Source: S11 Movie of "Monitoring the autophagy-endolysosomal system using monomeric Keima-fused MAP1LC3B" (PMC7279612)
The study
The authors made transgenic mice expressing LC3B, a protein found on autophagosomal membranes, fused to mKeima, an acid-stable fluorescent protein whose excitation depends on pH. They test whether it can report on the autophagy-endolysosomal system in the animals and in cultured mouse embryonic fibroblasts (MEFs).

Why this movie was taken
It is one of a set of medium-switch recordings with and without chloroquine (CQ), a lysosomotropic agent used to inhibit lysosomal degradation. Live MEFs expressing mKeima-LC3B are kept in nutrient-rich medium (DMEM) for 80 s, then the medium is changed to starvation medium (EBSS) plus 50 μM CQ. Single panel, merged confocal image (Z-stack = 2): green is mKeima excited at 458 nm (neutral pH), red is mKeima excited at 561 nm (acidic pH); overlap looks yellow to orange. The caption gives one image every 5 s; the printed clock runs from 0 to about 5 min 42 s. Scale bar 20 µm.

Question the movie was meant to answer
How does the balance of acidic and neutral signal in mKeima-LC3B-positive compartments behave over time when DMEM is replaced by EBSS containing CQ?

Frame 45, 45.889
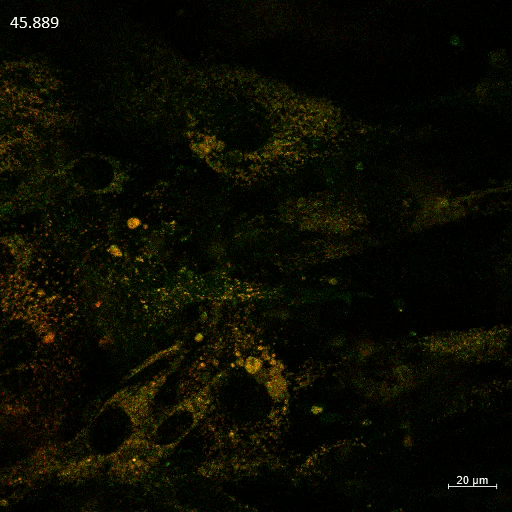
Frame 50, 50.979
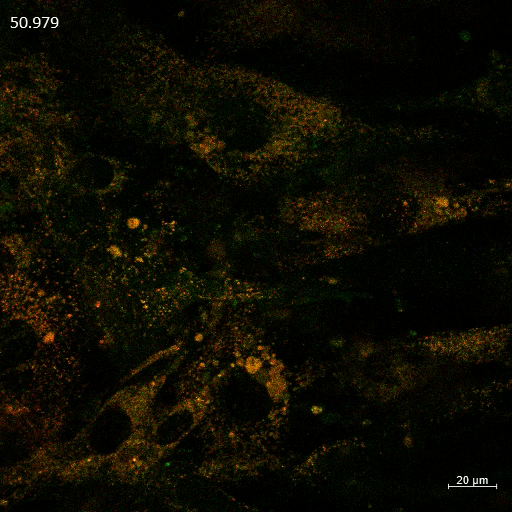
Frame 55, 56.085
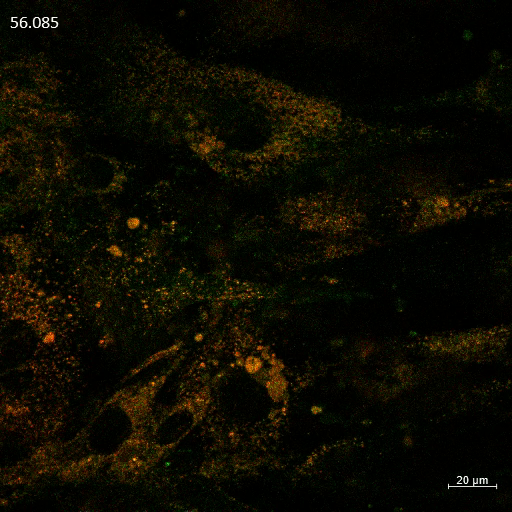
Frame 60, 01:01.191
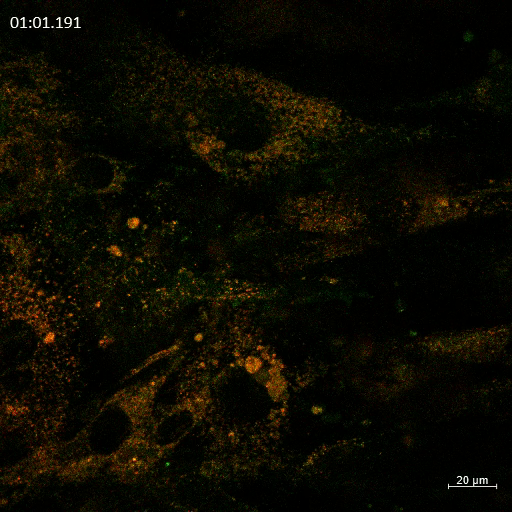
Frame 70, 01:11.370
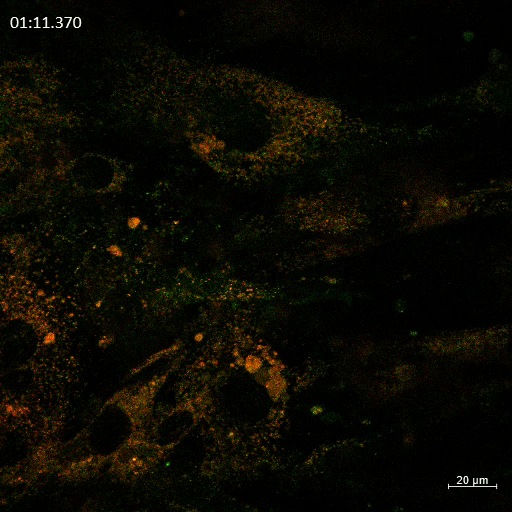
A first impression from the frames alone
The cell that acidifies first is not the first to neutralise. Frames: the left-edge cell turns acidic about 5 s before the others. Yet at 1:27 to 1:52 its puncta still lean more acidic than the granular cytoplasm of the upper-left and large upper cells, which are already moving to neutral. Inference: if one incoming solution carries both EBSS and chloroquine, slow mixing alone should keep the same order in both phases. The mismatch suggests that neutralisation is limited by each cell's own vesicles (pump activity, buffering, drug accumulation). This bears on the summary's suggestion that slow mixing explains the delay.

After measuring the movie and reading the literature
Early acidifying cell is not first to neutralise
In one movie, the left-edge cell is among the first to turn acidic after starvation medium with chloroquine arrives but is only mid-order in losing that acidity; brighter compartments often neutralise later, though not in every movie, and the cause was not tested.

The decisive tests cannot be run: there is no dye in the incoming medium, no unmerged data and no pH calibration. The mismatch itself could be examined in one movie, S11. An added noise control also went partly against my first reading.

Adding starvation medium with chloroquine makes LC3-positive compartments first more acidic, then neutral. The first reader saw the left-edge cell lead the first phase but not the second. That is seen, in reduced form. At 45.9 s left-edge puncta had made 56% of their rise and the large upper cell 4%, but lower-right cytoplasm had made 53%. 'First' rests on one 5.1 s image. Half-neutralisation came at 106 s upper-left, 110 lower-right, 120 large upper, 126 left edge and 194 in perinuclear clusters. Two of five other regions are clearly earlier than the left edge. Of the two cells the reader named, only upper-left is; the large upper cell is not separable at half-time.

The reader's cause is vesicle-limited neutralisation. In S11 the brightest quarter of puncta lagged the dimmest in five of five regions, and in the lower-right area clusters lagged fine puncta by about 84 s. But noise alone produces some such correlation. It is exceeded in three of five S11 regions, and not in the left-edge or upper-left cells on which the claim turns. S13 shows the effect in four of four regions; S10 and S12 in none of four, though they neutralise within a few images. Brightness is only a proxy; buffering, pump activity and drug accumulation were not measured.

Uneven delivery stays open. In S13, left cells lag others by about 20 s and fronts cross single cells. S11 is much slower than the other chloroquine movies, as incomplete exchange would give. Acidification may saturate early while chloroquine accumulates, so reordering does not exclude mixing. Against a simple front, position explains 6% of variance in S11.

The paper reports the transient acidification in this movie, averages it in Fig 9B, and describes periphery-to-centre neutralisation in S13 as slow penetration. In my measurements that order was clear in two of seven regions. Figs 7, 8, S4 and S5 show no chloroquine switch. No passage I read compares the phases. The principle is known: modelling makes chloroquine's pH effect depend on buffering and lysosomal volume.

Verdict: order mismatch partly confirmed in one field; compartment control plausible at about 50%; a modest new case of known behaviour.

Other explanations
(1) Slow or uneven CQ delivery (about 30% as main cause). For: in S13 bottom and right cells reach half-time at about 62-64 s and left cells at 80-87 s, with fronts crossing single cells; S11 is far slower than S10, S12 and S13, as incomplete exchange would give. Acidification could saturate after partial exchange while CQ accumulates, so a changed order does not exclude mixing. Against: in S11 a plane in x and y explains 6% of half-time variance. Decisive test, an inert dye, cannot be run.

(2) Depth in the cell, the authors' slow penetration. For: lower right, half-time falls with distance from the nucleus (rho -0.56; -0.33 at equal brightness), and S13 upper-left cell (-0.52; -0.70). Against: clear in only these 2 of 7 regions with a nucleus marked; large upper -0.28 falls to -0.09 at equal brightness, left edge is positive (0.16; 0.29), and 3 of 4 S13 cells are near zero or positive. Centres were placed by eye.

(3) Start and peak ratio: real but partial; explains most of the apparent lag behind the large upper cell, not the 20 s lag behind upper-left.

(4) Onset sampling: two slices and two excitations per 5.1 s image, with signal disturbed by the exchange; weakens 'first to acidify', not the neutralisation order.

(5) Bleaching, drift, saturation: unlikely.

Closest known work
Nearest, opened: PMC7279612 (source). Same movie; reports transient acidification then CQ neutralisation, and periphery-to-centre order in S13. Left as new: the order mismatch in one field, and a brightness dependence in 7 of 13 regions.
PMC8742698 (opened, passages): ion-trapping model of chloroquine, pH change equals drug concentration over buffering capacity, lysosomal volume matters. Same principle; no imaging order.
PMC12864862 (opened, passages): perinuclear lysosomes more acidic than peripheral. Steady state, not CQ kinetics.
PMC6382017 (opened, passages): lysosomal pH time courses after GPN; no compartment order in what I read.
PMC9819001 (abstract only): glutamine-derived ammonium tunes lysosomal pH; bears on the acid step.

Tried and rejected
Left edge as unique first responder: rejected (lower-right cytoplasm matches). Left edge slower than the large upper cell at half-time: not supported. My earlier reading that within-cell brightness correlation holds in all three cells tested: narrowed, because a noise null accounts for LeftEdge. Generality of the brightness effect: failed in S10 and S12 (0 of 4 regions). General periphery-to-centre order: not found (2 of 7 regions clear). Planar drug front in S11: rejected (R2 0.06). Starting ratio as sole driver: only moderate (tile rho 0.37). Sharp raster edge at 45.9 s: none in row profiles. Background offset: no effect on order.

